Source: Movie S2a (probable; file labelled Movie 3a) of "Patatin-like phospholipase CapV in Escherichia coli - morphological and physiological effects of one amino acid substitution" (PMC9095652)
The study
The authors overexpress CapV, or a variant with one amino acid changed (CapV-Q329R), from an arabinose-inducible plasmid (pBAD28) in E. coli K-12 MG1655, and examine cell shape, swimming and other traits.

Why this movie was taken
It is part of a series examining live cells at different times and inducer doses. If it is Movie S2a, these are MG1655 cells carrying the CapV-Q329R plasmid, 22 h after induction with 0.1% L-arabinose in TB medium at 37 °C; a companion clip uses 0.2%. Single panel, no fluorescent marker mentioned for this series. No clock or scale bar is visible in the supplied frames; frame interval and scale are not stated.

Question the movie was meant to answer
What shapes and lengths do the cells have at this time after induction, and do any of them move?

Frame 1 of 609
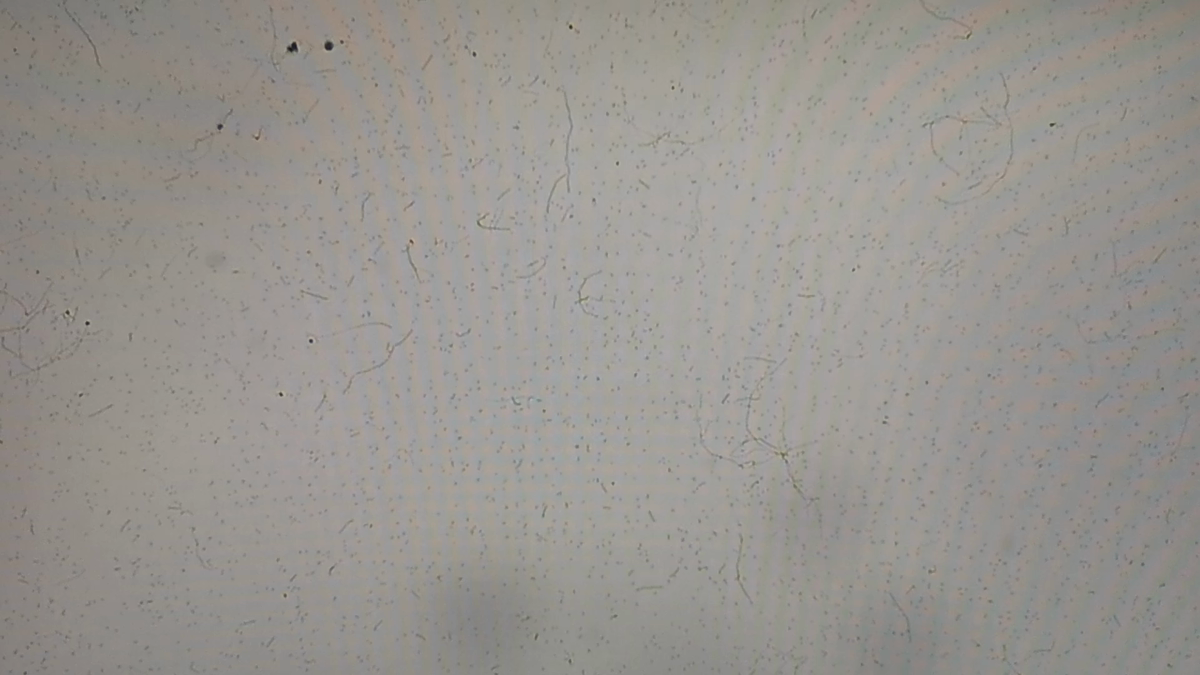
This is a population of E. coli in which growth and division appear to have come apart in some cells. Normally a rod elongates by inserting new wall along its sides, then FtsZ assembles a ring at midcell, placed there by the Min system and nucleoid occlusion, and splits it in two. If division stalls while elongation continues, the cell becomes a filament. CapV is a patatin-like phospholipase, and the experiment asks how overexpressing it, or probably here its Q329R variant, changes cell shape and flagellar swimming.

The population is strikingly mixed: most cells are short, appearing as dots or stubby rods, while a minority are filaments ranging from several to tens of short-cell lengths. The longest bend, kink or loop, as thin flexible cells can, and several meet at a knot with arms radiating outward, probably entangled or adhering rather than branched. Septa are not resolved, so some could be chains of unseparated cells.

If this is the 22 h sample, the short cells may have escaped induction or resumed division as MG1655 consumed the arabinose, but that is a guess. One frame cannot show whether any cell swims; the coming frames must separate self-propulsion from Brownian motion and flow.

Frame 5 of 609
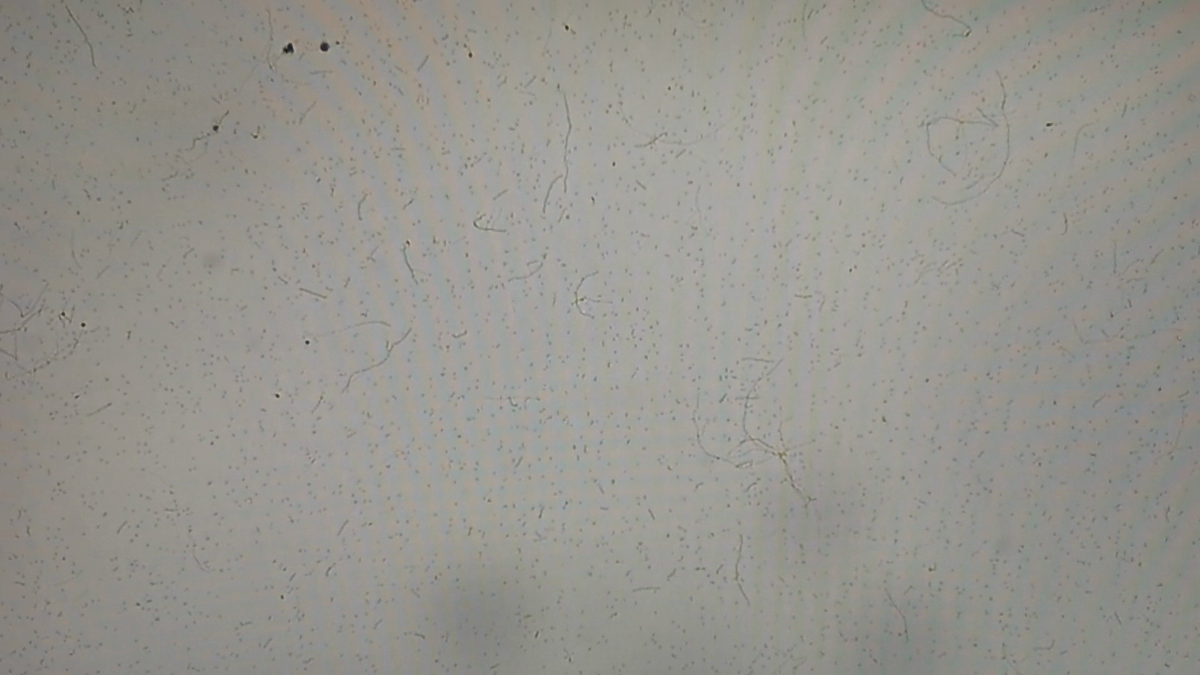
The suspension is not yet at rest: over these few frames short cells all over the field already slip the same way, toward the corner where the loop lies, past debris that stays put relative to the loop and knot. So many short cells moving together in one direction are being carried by liquid, probably still settling after mounting; swimmers would each take their own heading.

The loop, the hooked cell and the knot with its arms keep their contours and their spacing to the debris, so these cells are held, probably on the glass or by each other. The filament in the upper left corner and the long straight one near the centre are held only in part, because their upper ends are already being pushed along with the short cells. The whole picture also shifts by a small amount, debris and out-of-focus shadows included, which is camera movement and says nothing about the cells.

Stillness does not prove that the held filaments lack flagella. No growth or division is visible.

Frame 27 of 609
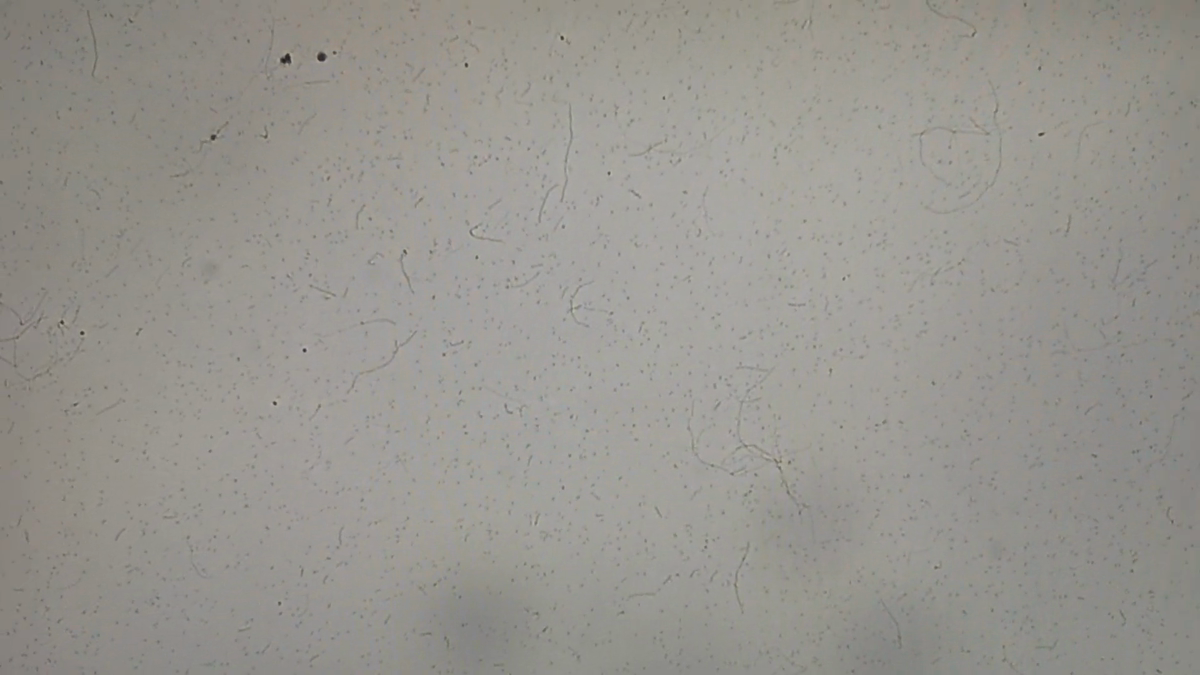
Liquid is still streaming past the cells, and it shows which filaments are free to move. Free short cells all travel toward the loop's corner, fastest at the start and already slower by the end of this interval. The filament in the upper left corner swings its upper end through several tens of degrees about a lower end that hardly moves, the long straight one near the centre is pushed upward and over at its top, and the one below the knot starts to lean the same way. The steep rod at the far right tilts too. All lean downstream, as flexible cells fixed at one point would in a current; flagella would not give one shared direction.

The loop, the knot and the hooked cell keep their shapes against debris, so they are held at several points, by adhesion or entanglement. The slow shift that cells, debris and out-of-focus shadows share is camera movement.

Against this one-way stream I find no short cell with its own rapid heading. No filament visibly lengthens or divides.

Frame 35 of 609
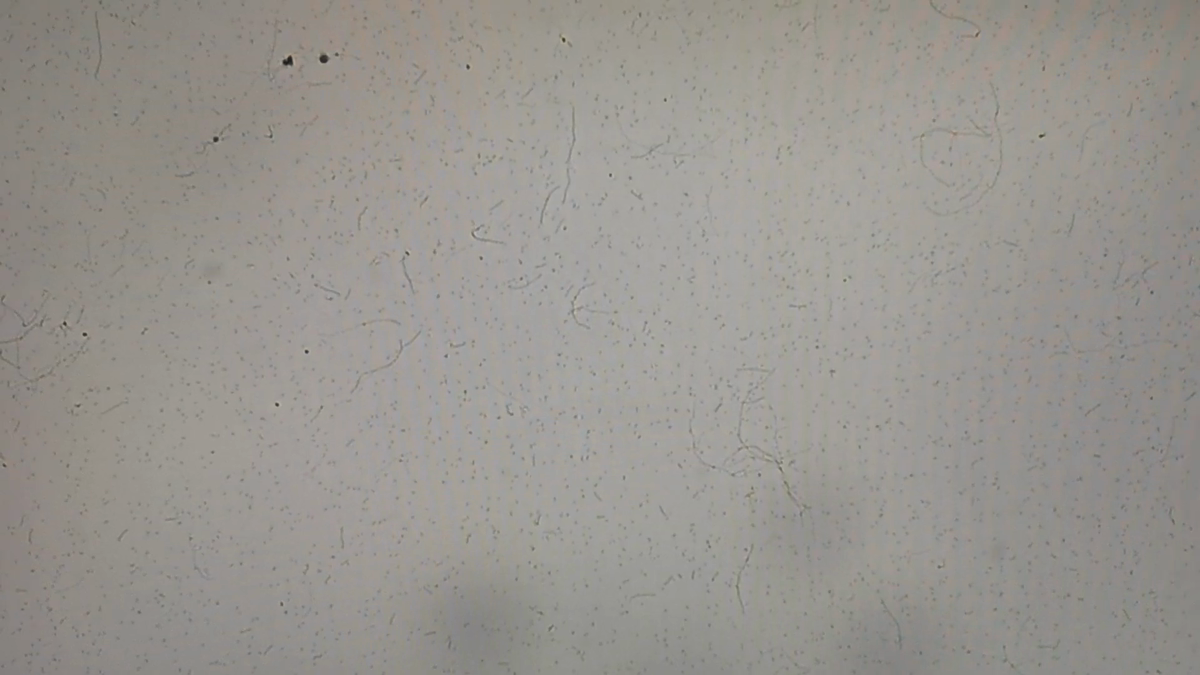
The current past the cells is dying down but has not stopped. Free short cells still move together toward the loop's corner, more slowly than before, and the filaments that are held at one end follow: the one in the upper left corner swings a little further, while the long straight one advances only slightly against the debris. Their slowing along with the short cells supports liquid drag as the cause, since flagellar thrust would not fade in step across separate cells.

The loop, the knot and the hooked cell stay fixed relative to debris, so they remain anchored. A faint curved arm continues from the crossed rods to the right of the straight filament. It has been there from the start and lies partly out of focus, so it is neither growth nor an arrival, and lengths of such cells are underestimates.

No short cell shows a fast run of its own against the stream, and no filament visibly divides.

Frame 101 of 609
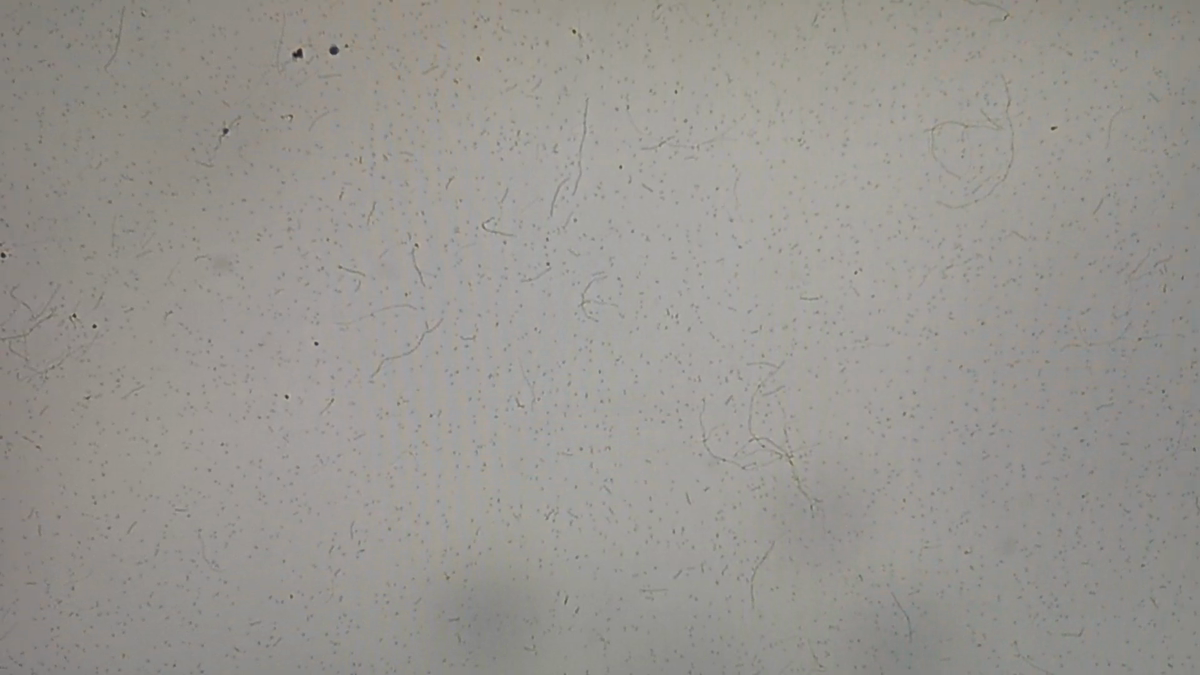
The current fades through this interval, and the partly held filaments finish bending to it. Free short cells still drift toward the loop's corner, but by the end they need several times as many frames to cover the same distance as at the start. The filament below the knot swings its upper end that way while its lower end stays, the one in the upper left corner leans over further, and the curved filament left of centre shifts along the stream. At the far right the steep arm of the crossed rods leans over by about 30 degrees, so it comes to lie more nearly parallel with its neighbour, while the point where they meet stays put.

Separate filaments that all lean downstream about fixed points are best explained by partial attachment in a weakening flow. Weak flagellar torque is not needed, though not excluded for any one cell. The loop and knot keep their form and place among the debris; the drift they share with debris and out-of-focus shadows is the camera.

No filament visibly divides, and no short cell makes a fast run of its own.

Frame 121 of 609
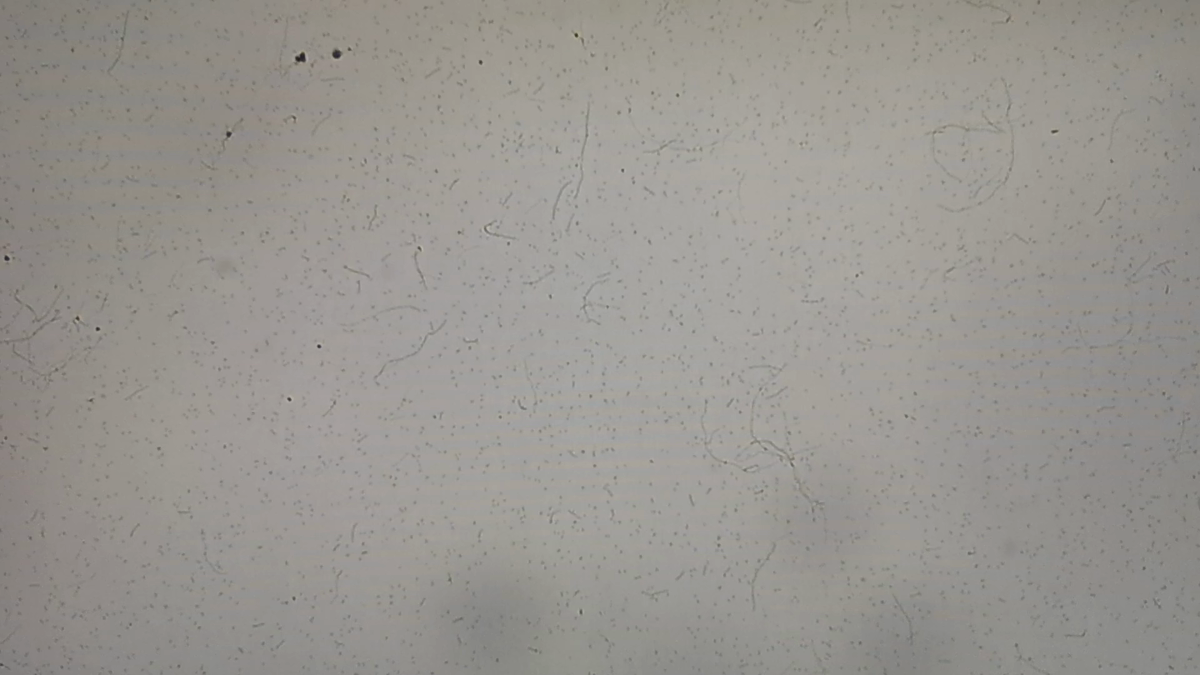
The current has nearly run down, and the filaments it had bent stay where it left them. Free short cells creep only slightly in the earlier direction, and the straight filament, the filament below the knot and the one in the upper left corner hardly change angle against debris. They do not spring back, so they are probably limp, stuck at new points, or both.

The rods at the far right keep the same angles. The faint filament below them looks more curved at one arm, where a short dark rod lies close to it, so the extra curve may be that neighbour. The picture also creeps a little more at the left than around the big loop, debris and out-of-focus shadows included; that is a slight change in magnification, not uneven flow.

The short oblique rod in the loop's lower gap is turning slowly toward upright without leaving its place. No filament measurably elongates or divides.

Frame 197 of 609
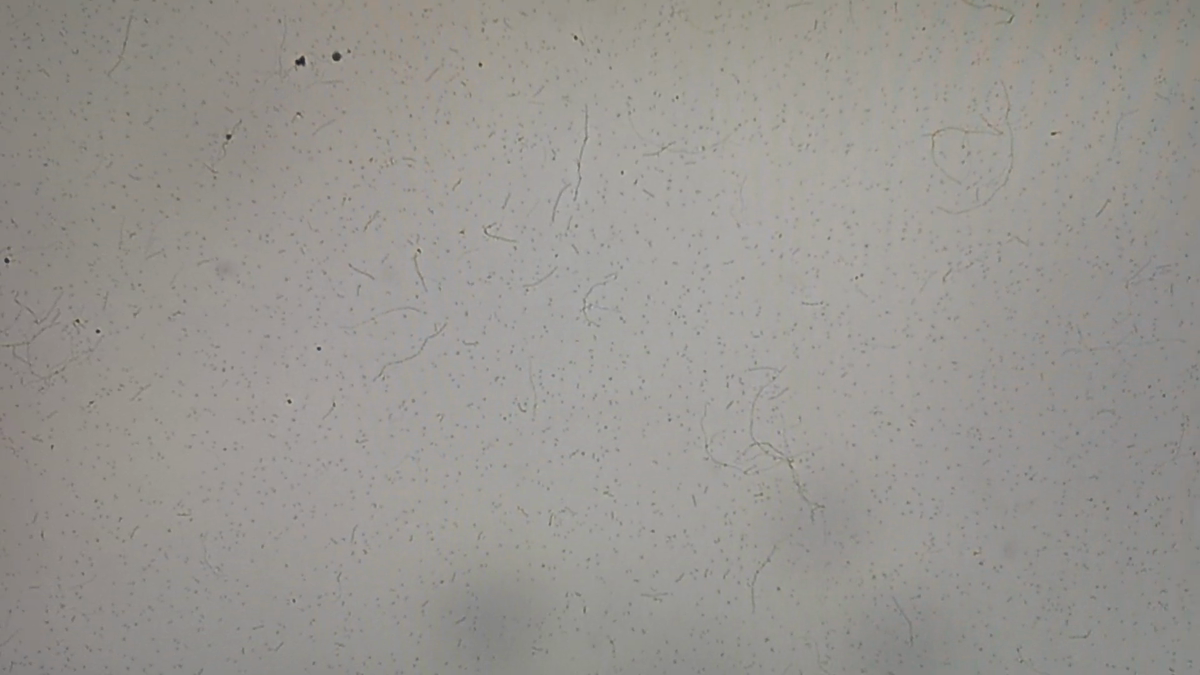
The suspension comes to rest, and its short cells now sort into held and free. By the end of the interval the shared stream has almost gone: many short cells stay fixed against debris, probably stuck to the glass, while the rest jitter and wander locally. The filaments bent by the earlier current keep their new positions.

One short rod in the loop's open side turns while its centre stays in place. It swings about 40 degrees, from oblique to upright, with hardly a step back. A cell pinned near its middle can turn by Brownian motion, but such turning should go both ways, so this one deserves following.

The faint filament at the far right loses its upturned dark tip, probably because a rod lying against it moved off; no division is needed. Loop, knot, straight filament, debris and out-of-focus shadows shift and return together, which is the camera. The loop keeps its outline, and no short cell makes a fast run.

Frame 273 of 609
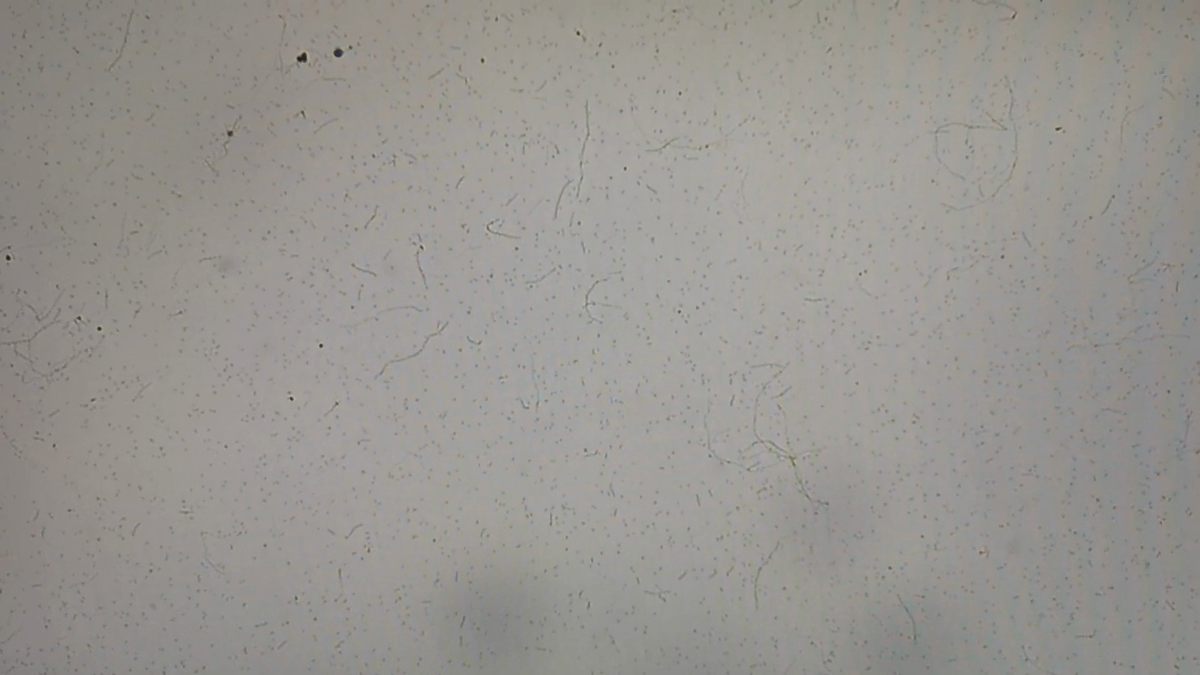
The liquid is now almost still, which makes this the best test so far for swimming, and I see no brisk swimmer. Many short cells stay fixed; most of the others wander locally. A small minority of dots creep in fairly straight lines, on different headings, at about the length of a short rod per 40 frames. Weak propulsion or small currents at another depth could do that, and the two cannot be separated here.

A short rod below the loop turns to a steeper angle but stays near its neighbours, as Brownian rotation would allow. The rod in the loop's lower gap passes upright and leans slightly the other way, still turning in the same sense. A rod to the right of the loop looks somewhat longer, a gain too modest and blur-prone to count as growth.

Loop, knot, hooked cell, debris and out-of-focus shadows shift together, which is the camera. The filaments neither visibly divide nor measurably elongate.

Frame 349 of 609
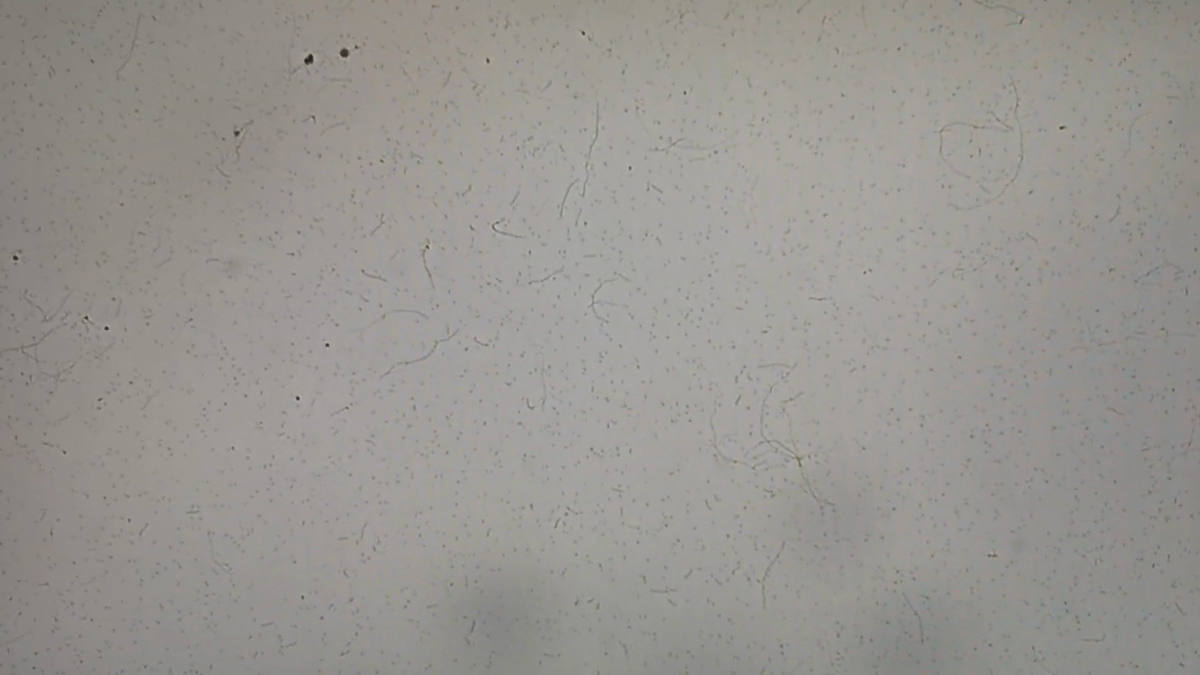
A sudden pulse of liquid sweeps the free cells near the end of this interval. Until then the suspension is nearly still, with at most a very slow creep of free cells opposite to the early current. Then, within a few frames, free short cells lurch together toward the far right and slightly down the field, while debris, loop and knot hold their places. A knock to the preparation is a likely cause; cells starting to swim would not share a heading.

The filaments held at one end respond again. At the far right the steep arm of the crossed rods drops to a clearly lower angle about its fixed point, and the upper arm of the curved filament left of centre begins to sink. A short filament below and to the right of the loop moves with the pulse and then looks shorter, probably because it tilted; no detached piece is visible.

The rod in the loop's gap has kept turning in the same sense and stays put through the pulse. The loop keeps its outline.

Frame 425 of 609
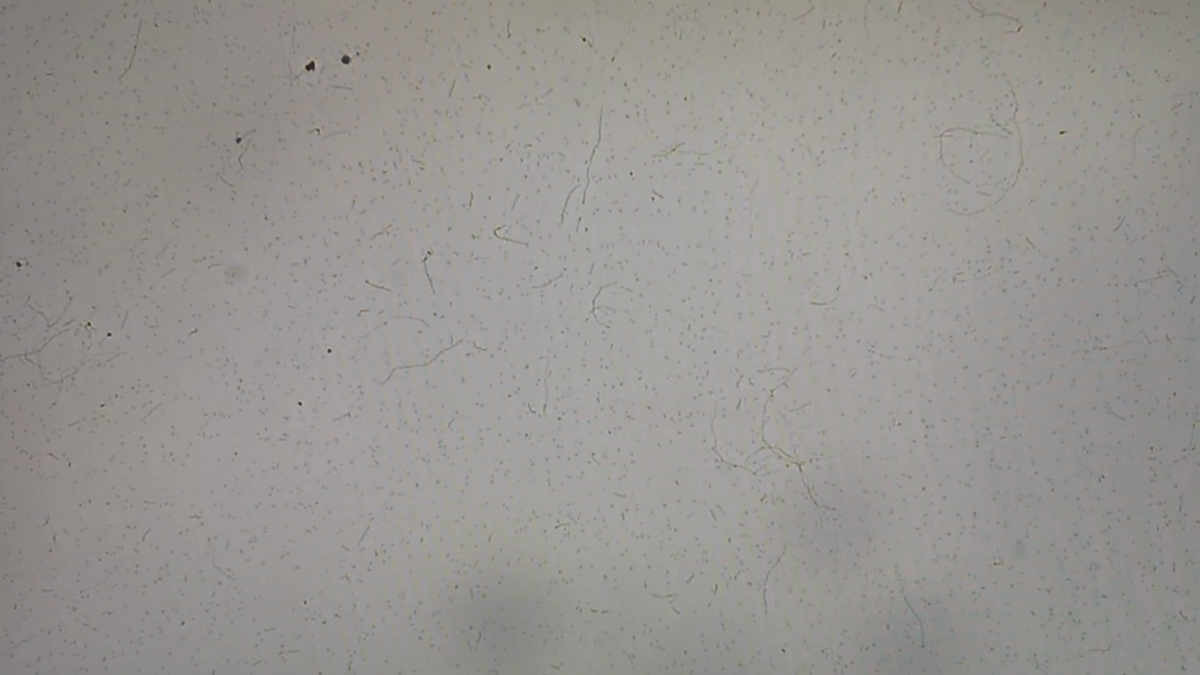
After the pulse the free cells settle, and the partly held filaments keep relaxing. Short cells now creep very slowly down the field, and the far-right arm sinks further about its fixed point. The curved filament left of centre lowers its upper arm and straightens, and the long straight filament slips back a little from where the first current left it. Filaments moving with even a weak, late drift fit limp bodies anchored at one place, not flagellar pushing.

The loop is more than one cell. Its horizontal arm comes away from the short oblique piece beside the crossing, whose free end now looks hooked, while the outer curve holds. So the closed outline is at least partly an overlap of filaments.

The rod in the loop's gap turns on toward horizontal, in the same sense and in place. Near the lower right a curved filament shows more of its upper part, probably by tilting into focus. The joint step of all cells and debris is the camera. No division is visible.

